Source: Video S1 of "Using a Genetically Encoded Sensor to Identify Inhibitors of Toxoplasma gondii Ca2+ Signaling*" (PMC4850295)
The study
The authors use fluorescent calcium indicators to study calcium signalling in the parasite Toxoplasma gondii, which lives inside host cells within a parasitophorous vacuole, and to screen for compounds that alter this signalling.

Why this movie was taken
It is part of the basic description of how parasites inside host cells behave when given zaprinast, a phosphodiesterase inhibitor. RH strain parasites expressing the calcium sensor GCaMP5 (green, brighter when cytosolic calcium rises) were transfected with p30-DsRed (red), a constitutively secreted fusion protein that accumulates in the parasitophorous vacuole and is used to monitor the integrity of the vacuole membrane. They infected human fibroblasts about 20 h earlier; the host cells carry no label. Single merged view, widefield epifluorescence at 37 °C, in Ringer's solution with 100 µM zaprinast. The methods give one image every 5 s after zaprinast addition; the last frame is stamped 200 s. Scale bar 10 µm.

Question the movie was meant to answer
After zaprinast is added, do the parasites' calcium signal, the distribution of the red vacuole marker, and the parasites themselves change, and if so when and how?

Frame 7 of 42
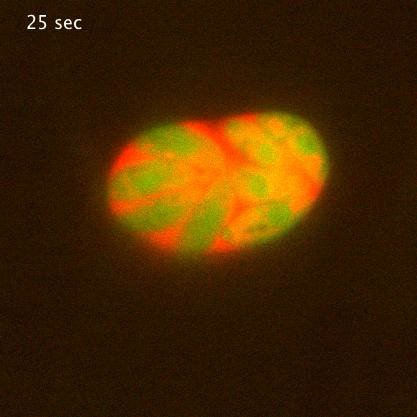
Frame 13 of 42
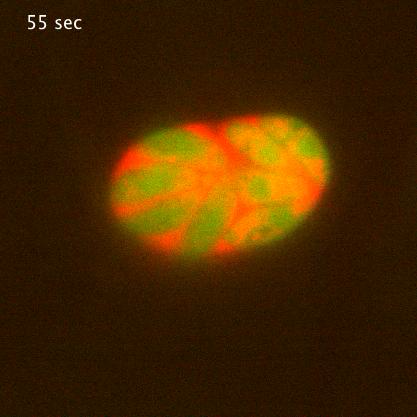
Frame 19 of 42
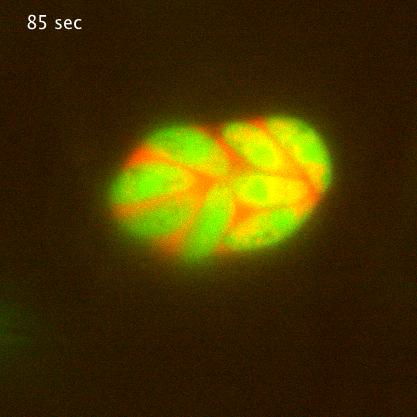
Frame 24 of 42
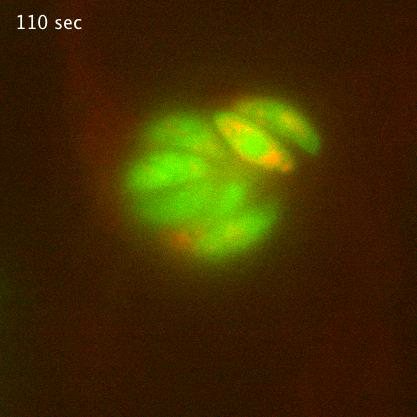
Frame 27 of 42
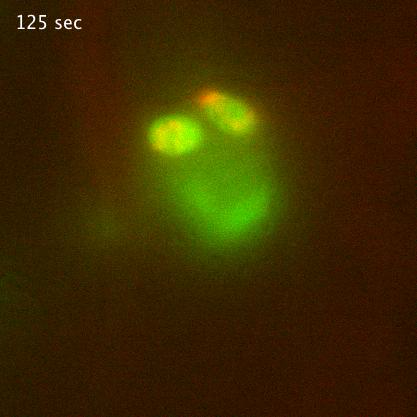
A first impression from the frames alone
Calcium timing segregates mainly by half: the DsRed-poor four reach high GCaMP5 first and decline first. At 65 s the four DsRed-poor parasites are uniformly very bright while the DsRed-retaining four are intermediate. By 70 s all are bright, and by 80-85 s the DsRed-poor half is already dimmer. So neighbours within a half are more alike than parasites across halves, which suggests coupling inside a sub-cluster (shared residual body), an inherited sister-lineage threshold, or an effect of DsRed load. The earlier notes report one exception: a far-end parasite was brightest at 60 s. The pattern is seen at 5 s sampling; the mechanism is inference. DsRed overlap or saturation could distort the comparison.

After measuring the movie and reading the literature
Half a parasite rosette nears calcium peak first
In one eight-parasite Toxoplasma vacuole given zaprinast, all four parasites poor in the red marker were near their calcium peak at 65 s and none of the four red-marked ones was, but a red-marked one began to rise first, and one vacuole cannot show why.

The tests that would explain this pattern cannot be run here: there is one vacuole, sampled every 5 s, and no other movie of the paper carries DsRed. What follows is about eight parasites.

Four of them keep DsRed after the vacuole leaks and four do not. After zaprinast, the four without it get close to their calcium peak sooner. Because cell bodies are clipped white, I used unclipped edge pixels after correcting drift. At 65 s, 4 of 4 DsRed-poor parasites are above 0.9 of their peak rise and 0 of 4 DsRed-retaining ones are above 0.75 (p = 0.029, the best possible with four against four, and chosen after looking). Halos around the vacuole agree: left peaks at 65 s, right at 70 s. The estimated lag is 2.7 s, finer than the sampling.

Several measurements go against a clean split. The first parasite to rise, R2, is DsRed-retaining; it is nearly halfway up at 60 s, stalls at 65 s and rises again at 70 s. Onset at 60 s does not separate the halves (p = 0.83-0.94). L1 peaks at 70 s, with the other half. Normalised cell bodies at 65 s give only p = 0.11-0.14, though they are clipped. In the second peak the right half leads instead, with parasites already moving.

The claim that the DsRed-poor half also declines first is not secure. The left halo does turn down a frame sooner, but per-cell fall times lose significance once drift is corrected (p = 0.086 and 0.49), and one DsRed-retaining cell falls before all the others in one version. Normalised cell-body values do not differ at 80-85 s.

In S2, 2 of 10 objects brightened part first without DsRed, so small stagger inside a vacuole is not special to DsRed. Under Enh1 in S3, single parasites light up alone.

The paper reports the double peak for whole vacuoles. Its Fig. 1A skips the relevant seconds, and Fig. 6B shows slight onset differences between parasites without their position. Nearby work shows that vacuole mates exchange protein, not that calcium is timed by sub-cluster.

My view: scatter between parasites, sorted by position in this vacuole, is the leading explanation (about 42%). Lineage (20%), coupling (13%) and DsRed load (10%) remain, and are confounded with one another. Only the order within this vacuole is seen; its cause is untested.

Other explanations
1. Sister-lineage threshold (about 20%). Inferred: a plasmid lost by one daughter early would give a DsRed-rich and a DsRed-poor clone. For: 4/4 DsRed split, 4 v 4 split at 65 s. Against: R2 rises first; second-peak order reverses; lineage not tracked; no paper found on such plasmid loss in Toxoplasma. 

2. Coupling inside each four (about 13%). For: vacuole mates share GFP by FRAP (PMC5477499); R2 re-rises with its half. Against: R1 is not raised beside R2 at 60 s; GFP exchange takes about 1 min (a small or regenerative signal could be faster); lone firing under Enh1. 

3. DsRed load slows the response (about 10%). For: all four slower-to-peak cells carry DsRed. Against: the earliest cell, R2, carries it too; fully confounded with position and presumed lineage. 

4. Imaging artefact accounts for the lag (about 10%): focus, blur, clipping. For: clipping inflates the cell-body difference and the decline difference; edge pixels mix neighbours. Against: lag holds in unclipped, registered pixels and halos; red barely changes. 

5. Uneven drug or ion access across the vacuole (about 5%). Not tested; R2 at the far end rising first argues against a simple left-to-right front.

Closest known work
Nearest: PMC4850295, the source (opened). Same movie, whole-vacuole double peak, single-parasite kymographs under zaprinast and Enh1. Left as new: only the order of parasites inside this one vacuole relative to DsRed retention. 
PMC5477499 (passages): vacuole mates share soluble GFP, recovery about 1 min; early bradyzoites connected two by two; no calcium timing in the passages read. 
PMC6372287 (passages): formin 3 maintains the connection; no intravacuolar calcium timing in the passages read. 
PMC5375643 (passages): actin network links parasites, collapses 10-60 s after ionophore; no per-parasite calcium. 
PMC8683080 (passages): calcium in bradyzoites and vacuoles; no sister-cluster timing. 
PMC8382974 (passages): vacuole-level signals. 
Eight searches (16-18, 25, 26, 32, 33, 36) found nothing on calcium timing by sub-cluster; they cover open PubMed Central titles and abstracts only.

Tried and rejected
Cell-body peak and decline times: clipped. My earlier view that both halves decay alike: withdrawn, since single cells vary from 0.43 to 1.0 after 15 s. My earlier statement that drift was under 1 px over frames 12-19: true per step, but about 2 px cumulated, so traces were redone after registration. The decline difference weakened with registration. Red bleed as cause: red barely changes. S2 first crops were misplaced, replaced by segmentation; S2 single parasites not resolved. Neighbour co-firing in S3 viewed, not measured.

